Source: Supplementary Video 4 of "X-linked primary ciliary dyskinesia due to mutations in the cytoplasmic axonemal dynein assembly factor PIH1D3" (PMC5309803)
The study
The authors look for the genetic causes of primary ciliary dyskinesia (PCD), an inherited disorder of motile cilia, in patients with no molecular diagnosis, and examine the structure and motility of cilia from people carrying variants in the X-linked gene PIH1D3, with a zebrafish line for comparison.

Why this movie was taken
It is part of the high-speed video microscopy (HSVM) of human respiratory cilia. It shows ciliated respiratory epithelium from one affected male, PCD12 II:1, who carries the PIH1D3 variant c.127G>T (p.Glu43*). The ciliated edge is seen from the side; a companion video shows the same patient from the top, and other videos show healthy controls and another patient. Single greyscale panel of transmitted light; no fluorescent marker or stain is indicated. 250 frames, 320 by 240 pixels. Frame rate, playback speed and scale are not stated for the human recordings, and no clock or scale bar is visible in the frames supplied.

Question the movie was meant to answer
Do the cilia of this patient move, and if so, how, and is it the same all along the edge?

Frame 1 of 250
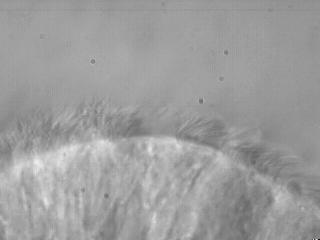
This strip of airway epithelium is a row of tall columnar cells standing side by side, their long bodies running down from a smooth, curved apical border that carries the cilia. In healthy airway, each multiciliated cell bears a couple of hundred cilia. Outer and inner dynein arms slide the microtubule doublets of each axoneme, bending the cilium in a fast power stroke and a slower recovery stroke, and neighbours coordinate into waves that clear mucus. These dyneins are pre-assembled in the cytoplasm, and PIH1D3 is thought to help as a co-chaperone. The p.Glu43* stop comes very early, and a male has only one X-linked copy, so this patient probably lacks the working protein and loads too few dynein arms. The movie asks what motion remains.

The patient's cells have clearly built cilia: a dense fringe covers most of the border, which fits a defect in the motor rather than in ciliogenesis. On the flank in the close-up the cilia are splayed and cross one another; past a sparsely covered stretch at the crest, those on the other flank lie in combed, leaning tufts. One frame cannot separate a rigid lean from a phase of the beat, so motility is still open.

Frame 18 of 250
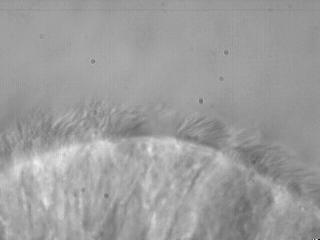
The ciliary fringe is moving in several patches at once, each over a short range. On the flank in the close-up, the cilia shift from a crossed tangle to more parallel, slanting strands, and those bordering the sparse stretch lean flatter over it. Down the opposite flank, the cilia first rise into an upright, curved posture by about frame 9, then swing back down the flank, so this patch already reverses once. The apical border and the cell bodies stay put, so the cilia themselves are moving rather than the tissue drifting. Beside the sparse stretch, the fan-shaped tuft holds almost the same posture, which favours a fixed lean there over a passing beat phase.

Such small bends could come from a few dynein arms still sliding doublets, perhaps assembled with help from other co-chaperones. Passive swaying driven by moving neighbours or fluid could look the same. Without a known frame rate, beat frequency cannot be judged, and repetition is needed to show a true beat.

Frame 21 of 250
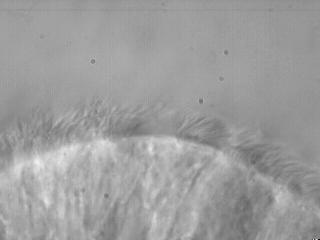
Over these few frames the patches are caught in different halves of their movement, and none completes a cycle. The cilia bordering the sparse stretch seem to draw back a little from it, softening the dense slanting edge they had formed, although this shift is close to the limit of what can be resolved. Further down the opposite flank, the cilia carry on the downward swing that began before frame 18, their upright strands becoming longer and more slanted. Two patches moving in opposite senses at once suggests that each bends on its own, but passive recoil or fluid-driven sway is still possible.

The fan-shaped tuft keeps its slant and outline, with at most faint changes at the tips. Its cilia are probably held stiff at one angle, as expected if their axonemes carry too few dynein arms to slide the doublets far enough for a bend. A pause, or an interval too short to sample a slow beat, would also look like this, so the tuft's immobility still needs a longer stretch to confirm.

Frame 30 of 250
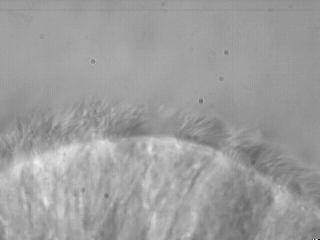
The splayed flank is bending back the other way. Its cilia gradually lose their parallel slant and begin to stand steeper, and those bordering the sparse stretch reach less far over it, continuing the small retreat suspected earlier. A lean followed by a return looks more like a weak to-and-fro movement than a one-way drift, although one reversal does not establish a rhythm. The crossing strands suggest that neighbouring cilia are not well coordinated.

Down the opposite flank the cilia finish their swing and lie in long, slanting lines, so this patch leans while the splayed flank recovers. A few remaining dynein arms probably slide the doublets enough for these shallow bends, though passive coupling to moving neighbours could contribute. The fan-shaped tuft again keeps its shape and angle between the two moving flanks, which strengthens the case for stiff, nearly immotile cilia there. Motility therefore appears uneven along the edge. The specks above the cilia never move and sit at the same places in the healthy-control recording, so they are dirt in the optics and cannot report fluid flow.

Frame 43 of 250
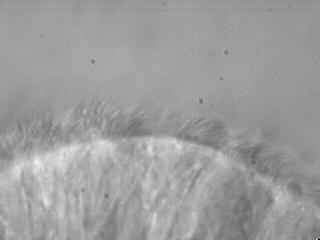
The cilia on the splayed flank go on to the opposite extreme of their swing. Their slanting strands gather into a steeper bundle, most upright shortly before frame 43, and those bordering the sparse stretch rise into a raised arch. This is the other half of the movement that peaked near frame 15, so one full lean-and-rise takes longer than the time elapsed here, and a reversal alone does not yet show a rhythm.

Faint, slightly out-of-focus cilia over the sparse stretch make the quickest movement: their tips sweep across toward the fan-shaped tuft in about twelve frames, so that stretch is not bare. Down the opposite flank the long, slanting strands rise again into an upright, curved posture. No wave passes from one of these patches to the next.

The fan-shaped tuft stays rooted at its fixed lean, but its strands arch slightly differently near the tips, so "nearly immotile" fits better than rigid. Residual dynein activity probably bends the moving axonemes, too little and too poorly coordinated to propel mucus effectively.

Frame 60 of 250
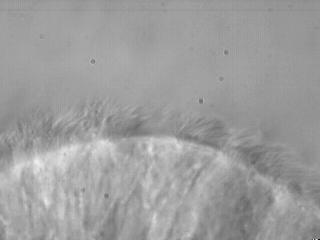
The cilia on the splayed flank swing from steep back to slanting, their second lean, and those bordering the sparse stretch again reach flat over it. The gap-side lean comes about forty frames after the one at frame 18, and the lean of the splayed flank a little longer after its first, which makes a repeated, low-amplitude beat the best reading so far. Such a return is harder to explain by random fluid sway and suggests that some dynein arms still drive bending, although the cilia swing only through a small angle.

Further down the opposite flank, the cilia stand most upright near frame 48, about forty frames after the first time, and then swing down into straighter, more parallel lines. The fan-shaped tuft keeps its lean and changes only slightly along its strands, while the faint cilia over the sparse stretch stay extended toward it. Motility therefore varies along the edge, perhaps because cells or axonemes retain different amounts of dynein, though mechanical crowding could also restrict the tuft.

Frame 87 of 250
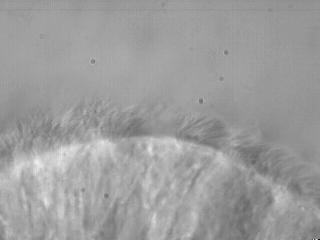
The cilia on the splayed flank rise out of their lean, reaching a steep posture by the end of the interval that resembles the one near frame 43. Those bordering the sparse stretch also lift into a raised arch. Both returns to a known posture favour weak active bending, probably by residual dynein arms, over passive drift. The swing stays small, so the stroke would probably move little mucus.

Further down the opposite flank, the cilia hold their straight, parallel slant until about frame 75 and then become upright and curved by frame 87, again about forty frames after the previous time. The faint cilia over the sparse stretch draw their tips back from the fan-shaped tuft over about twenty frames, more slowly than they had swept across. A quick forward sweep and a slower return is the order of a real ciliary beat, and passive sway would not readily give it. The fan-shaped tuft keeps its base and lean while its strands spread slightly, again more restrained than its neighbours.

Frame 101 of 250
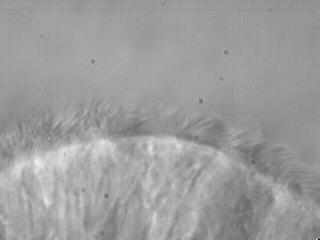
The cilia on both flanks are bending again, still over a short range. Late in the interval the splayed flank leaves its steep posture for coarser, slanting strands, and the cilia bordering the sparse stretch lie flat and point further over it, about forty frames after their lean at frame 60. Three gap-side leans at nearly equal spacing make a regular beat convincing there.

Down the flank beyond the crest the cilia split: those nearer the fan-shaped tuft stay raised in a rounded dome, while those further down swing into long, parallel lines close to their posture at frame 60. Even within this flank, then, they do not share one phase. The faint cilia over the sparse stretch have stopped drawing back and hold still until a new sweep starts at the very end. The fan-shaped tuft keeps its lean, its strands separating only slightly. Residual dynein probably produces these shallow bends, while the tuft's axonemes are weaker or mechanically restrained.

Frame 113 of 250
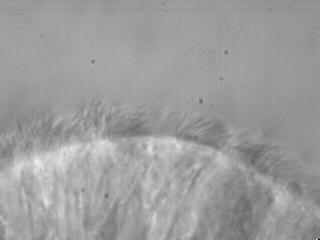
The cilia bordering the sparse stretch are bending back from their lean, the return part of another shallow swing. Their tips gradually lift away from the gap and the strands become more raised and arched, while their bases stay fixed to a still apical border. This is the third time the same rise has followed the same lean, so it fits a beat repeating about every forty frames, probably driven by residual dynein arms.

At the same time the faint cilia over the sparse stretch sweep quickly toward the fan-shaped tuft, some seventy frames after their previous sweep. They therefore beat more slowly than the gap-side cilia next to them and are not simply carried by them. Further down the opposite flank, the cilia swing down into longer, slanting lines while the gap-side cilia rise, so different cells each keep their own phase.

The fan-shaped tuft between them holds its lean, with only slight extra curvature in its strands. Motility still differs from one patch to the next.

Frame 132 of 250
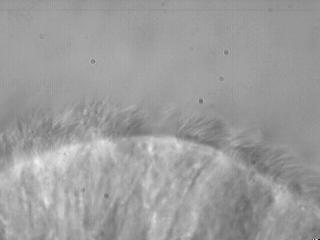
The cilia bordering the sparse stretch complete the raised half of their beat. They stand in an arch over much of the interval, then draw back and straighten further, their bases fixed on a still border. About thirty frames after their lean at frame 101 this is the phase expected from a steady beat of roughly forty frames, so the rhythm is holding. The splayed flank moves from slanting to steep over the same frames, on its own slightly longer cycle.

Further down the opposite flank, the slanting strands rise to a short, upright, curved posture near frame 124 and swing down again by frame 132. This is the fourth such rise, each about forty frames apart, and it makes dynein-driven bending more convincing than drift. The faint cilia over the sparse stretch stay extended toward the fan-shaped tuft. The tuft again holds its lean and outline almost unchanged, so its near-immobility now spans over half the movie.

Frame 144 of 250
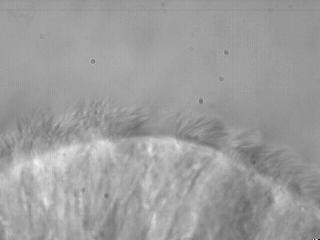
The cilia bordering the sparse stretch are swinging back into a lean, reversing the retreat that ended the last interval. Their slanting strands change little at first, then, mostly in the later frames, lie flatter and reach further over the gap, while their bases and the apical border stay still. This lean comes on time, about forty frames after the one at frame 101, which fits weak but sustained dynein-driven sliding; it is still a shallow bend. Further along that flank, the cilia are just leaving their steep posture and remain crossed and finely broken, so they do not join the lean as a wave.

Down the opposite flank, the cilia keep a straight, slanting posture. The fan-shaped tuft keeps its base and lean, but its strands separate more clearly, so some of its cilia probably flex slightly. The faint cilia over the sparse stretch, still extended toward the tuft, shift their angle only a little.

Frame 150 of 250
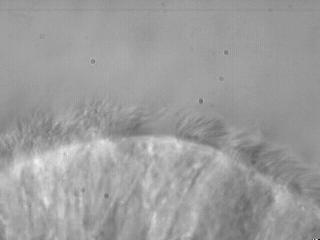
The cilia bordering the sparse stretch seem to be near the turning point of their shallow bend, with only a small change over these six frames. Their dense, slanting lower edge gradually softens and draws back slightly from the gap, while their bases stay fixed on a still apical border. This could be the start of another return, probably as weak dynein-driven sliding reverses, but the loss of contrast could also mean some cilia are bending out of focus.

The faint cilia over the sparse stretch become longer, clearer slanting strands and start to draw back from the fan-shaped tuft. Their last return began about seventy frames earlier, so they keep their own slow beat and are probably separate cilia, slightly out of focus, rather than tips of the gap-side ones.

The fan-shaped tuft holds its base and lean, but its strands curve slightly more, so limited flexing continues. Further down that flank, changes are small.

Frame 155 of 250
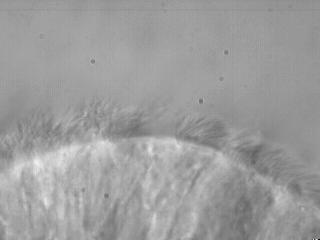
The cilia bordering the sparse stretch continue the return suspected at frame 150, again through a small arc. Their dense lower part loses its long slanting edge over the gap and the upper strands lift into the familiar raised arch. Residual dynein sliding probably drives this reversal, but elastic recoil of the axonemes could account for part of it.

The faint cilia over the gap draw back at the same moment, their strands standing steeper. The coincidence is not coupling: they return only about every seventy frames, against about forty for the gap-side cilia, so the two groups overlap now and then.

The fan-shaped tuft keeps its base and lean, with its strands only slightly straighter, and the cilia further down that flank just begin to rise from their slant. The motion is still local: the gap-side cilia reverse without carrying their neighbours into a wave.

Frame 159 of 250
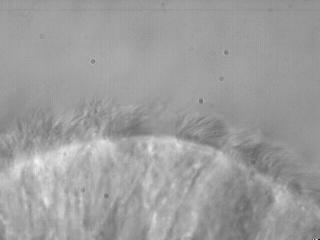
The cilia bordering the sparse stretch carry on with the return noted at frame 155, still through a small arc, and hold a raised arch with their bases fixed on a still apical border. The faint cilia over the gap continue to draw back from the fan-shaped tuft. A gradual change running the same way across about ten frames supports real unbending over flicker, probably from weak dynein-driven sliding plus elastic recoil of the axonemes.

The clearest change is further down the opposite flank, where the long slanting strands shorten, curl and stand more upright. This is the rising half of that patch's forty-frame beat, which recurs on time.

Deeper in the splayed flank, the crossed cilia keep nearly the same arrangement, with only a few slanting strands becoming more distinct, so the return does not spread as a wave. The fan-shaped tuft keeps its base and lean, its strands arching very slightly more toward the tips.

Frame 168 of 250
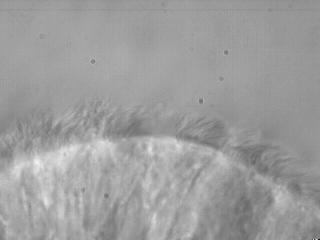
The cilia bordering the sparse stretch finish their return and turn. They hold a raised arch until about frame 165, and then the strands start to spread forward over the gap again, their bases fixed on a still apical border. Weak dynein-driven sliding reversing direction would give this, since elastic recoil alone would leave them at rest.

Further down the opposite flank the cilia reach their most upright, curled posture near frame 165, the strongest bend of this patch so far, and begin to swing down again. The cilia deeper in the splayed flank resolve into longer, parallel, slanting strands over the same frames. Adjacent patches can therefore shift together, but since their cycles differ in length this is more likely coincidence than coupling, and no wave travels along the edge.

The faint cilia over the gap finish drawing back and stop. The fan-shaped tuft keeps its base and lean while its strands separate and straighten slightly, again only limited flexing.

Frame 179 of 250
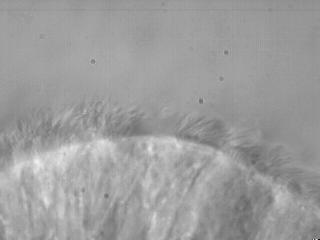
The cilia bordering the sparse stretch are moving into another shallow lean. Their strands spread slowly at first, then in the later frames the dense tips reach further over the gap, while their bases stay fixed on a still apical border. That fits weak dynein-driven sliding, since elastic recoil alone would have left them at rest; pull from moving neighbours remains possible.

The faint cilia over the gap also begin their quick sweep toward the fan-shaped tuft, the third one seen, again about seventy frames after the last. Deeper in the splayed flank, the long, slanting strands gather into shorter, steeper, crossed ones, so this patch rises while the gap-side cilia lean.

Further down the opposite flank, the cilia leave their upright, curled posture and swing down the flank, looking shorter midway as if some tilt out of focus. The fan-shaped tuft keeps its base and lean, its strands only slightly straighter. Motion remains patchy and shallow.

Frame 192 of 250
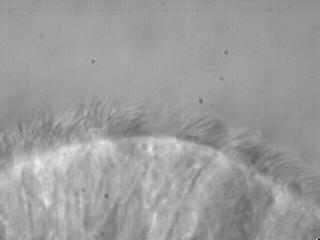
The cilia further down the flank beyond the crest finish unbending, from short strands into long, parallel, slanting lines. This returns them to the posture they held around frames 70, 110 and 150. Recovery of the same shape about every forty frames favours active bending, probably by the few dynein arms that still reach these axonemes, with elastic recoil perhaps helping one half. The arc remains small.

The cilia bordering the sparse stretch lie flattest near frame 184, on time, then finer, arched strands begin to rise. The faint cilia complete their sweep over the gap. Deeper in the splayed flank, the cilia swing clearly from steep back to slanting strands.

The fan-shaped tuft keeps its base and lean while its strands arch slightly more near the tips. It does not follow the faster beats on either side, but its slight flexing, strongest on the side facing the gap, has kept time with the slow sweeps of the faint cilia. Much of it is therefore probably passive, by contact, fluid drag or simple overlap in the image, on axonemes that are stiff or crowded.

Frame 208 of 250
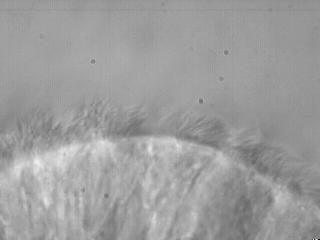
The cilia further down the flank beyond the crest bend back out of their straight posture, so this patch goes through the same two shapes again. Their long, parallel strands shorten and break into finer, steeper ones, becoming most upright near frame 205, about forty frames after the previous time. The furthest cilia at the edge of view instead end as straight strands projecting outward, so even within this flank they do not share one phase. Weak dynein-driven sliding probably powers the bend, although some apparent shortening may be cilia tilting out of focus.

Between this patch and the fan-shaped tuft, a small pale tuft keeps its angle while the cilia beside it rearrange. That makes a second restrained group, so motility can differ abruptly over a short stretch of border. The fan-shaped tuft also holds its lean, its strands separating slightly.

On the splayed flank, the gap-side cilia rise into their raised arch, and those furthest from the gap gather into steeper strands. The faint cilia over the sparse stretch stay extended until they begin to draw back at the end.

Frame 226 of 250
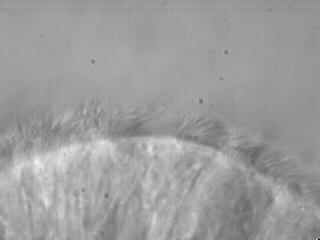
The cilia further down the flank beyond the crest make the forward half of their beat. Their short, curled, upright strands uncurl and swing down the flank, mostly from the middle of the interval, and end as finer, slanting lines. This repeats the alternation seen earlier and again favours active bending, probably by a few remaining dynein arms. The small pale tuft beside them rearranges slightly but keeps its place and angle, so it still looks restrained.

The cilia bordering the sparse stretch leave their raised arch, flatten and reach further over the gap, most clearly in the later frames, above a still apical border; this lean is again about forty frames after the last. The faint cilia move the other way, drawing back slowly from the fan-shaped tuft. Two neighbouring groups moving oppositely argue against one shared fluid sway. Further along that flank, the slanting strands swing to a steep posture, without a travelling wave.

The fan-shaped tuft keeps its base and lean, its strands only slightly rearranged.

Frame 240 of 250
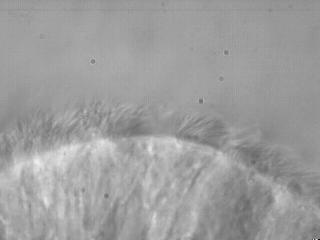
The cilia bordering the sparse stretch bend back from the lean they had reached at frame 226. Their flattened strands still extend over the gap at first, then gradually become steeper and more arched in the second half of the interval, while their bases stay fixed on a still apical border. Another reversal on schedule this late shows that the weak beat persists without running down, probably through a few remaining dynein arms, with elastic recoil helping the return.

Deeper in the splayed flank, the cilia turn from their steep posture near frame 230 and a pale opening among them fills with finer, slanting strands, so this patch leans as the gap-side cilia rise and no wave spreads. Down the opposite flank, the strands lie long and parallel near frame 231, then rise to an upright posture by the end. The faint cilia finish drawing back and hold.

The fan-shaped tuft keeps its base and lean, its strands only slightly finer and straighter. Most of the edge is weakly motile, with this patch nearly immotile.

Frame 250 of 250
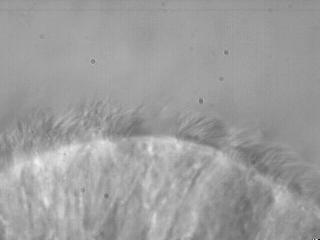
The cilia bordering the sparse stretch pass their raised posture and their tips start to stream toward the gap again, with their bases still fixed. The splayed flank slants into longer, more parallel strands. Down the opposite flank, the cilia turn from their upright posture near frame 242 and spread into longer, smoothly arched lines. The faint cilia begin a fourth quick sweep toward the fan-shaped tuft, which keeps its base and lean.

Over the whole movie, this patient's cilia do beat, but weakly, and each patch keeps its own steady rhythm: about 40 frames per cycle by the gap and beyond the crest, 48 on the splayed flank and 72 over the sparse stretch. One tuft is nearly immotile. Passive sway would make neighbours share a rhythm, so most of this bending is probably driven within the cilia. In the healthy-control side view, by contrast, the whole edge repeats every 41 frames or so, moves several times further, and turns progressively later from cell to cell, as a metachronal wave does. Here no wave forms, and such motion would probably clear little mucus. It fits too few dynein arms after loss of PIH1D3, although the movie cannot show the arms. Frequency in hertz remains unknown.

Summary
Airway epithelial cells clear mucus by beating their cilia, which bend when dynein arms slide the axonemal doublets. PIH1D3 is thought to help pre-assemble those dyneins, so this male's cells probably load too few. His cells still build a dense ciliary fringe, and much of it beats, but through a small range and without a common rhythm. Cilia bordering the sparse stretch lean over it near frames 18, 60, 101, 144, 184 and 226 and rise in between, a steady cycle of about 42 frames. Beyond the crest, cilia stand upright and curled near frames 9, 48, 87, 124, 165, 205 and 242 and slant down the flank in between, about every 39 frames. The splayed flank alternates between slanting and steep about every 48 frames. Faint cilia over the sparse stretch sweep quickly toward the fan-shaped tuft (frames 28–40, 104–114 and 174–186) and return more slowly, about every 72 frames. The tuft keeps its lean from frame 1 to 250. No travelling wave links the patches. Residual dynein probably drives the beats.

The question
The cilia do move, and not in the same way along the edge. Most patches make regular, low-amplitude beats from fixed bases; the fan-shaped tuft, and probably a small pale tuft beside it, barely flex. In the healthy-control side view the whole edge repeats about every 41 frames, travels roughly three times as far by the same measure, and turns progressively later from cell to cell. The patient therefore lacks range and coordination more than rhythm. If both movies were recorded at one rate, which is not stated, his faster patches beat at nearly the control pace. The movie gives no frequency in hertz, and one strip cannot show that the variant causes this.

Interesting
First, neighbouring patches keep different periods (about 40, 48 and 72 frames), each steady to within a few frames. Passive sway would follow a neighbour's rhythm, so these beats are probably self-driven but too weak to entrain one another. Confidence is high for the periods, moderate for the cause. Raising fluid viscosity, which strengthens coupling, or adding a dynein inhibitor such as ciliobrevin, would test it.

Second, something still powers these axonemes despite a very early stop. In other DNAAF6 (PIH1D3) patients, including one with p.Gln119*, outer-arm markers were undetectable in respiratory cilia (PMC7909641), and the human defect is listed as loss of outer arms and inner arms f and g (PMC7608865). Remaining inner arms of other types, assembled with other PIH proteins, could drive a shallow beat. This is a guess. Imaging motility, then staining the same cells for DNAH5, DNALI1 and other inner-arm heavy chains, would test it.

Third, the fan-shaped tuft's slight flexing follows the 72-frame sweep of the faint cilia beside it and not the faster beats nearby. It may be moved by them, or the faint cilia may simply overlap it in the image. Confidence is high for the match, low for the mechanism. Focusing through the tuft, or stopping the neighbouring cilia locally, would separate these.

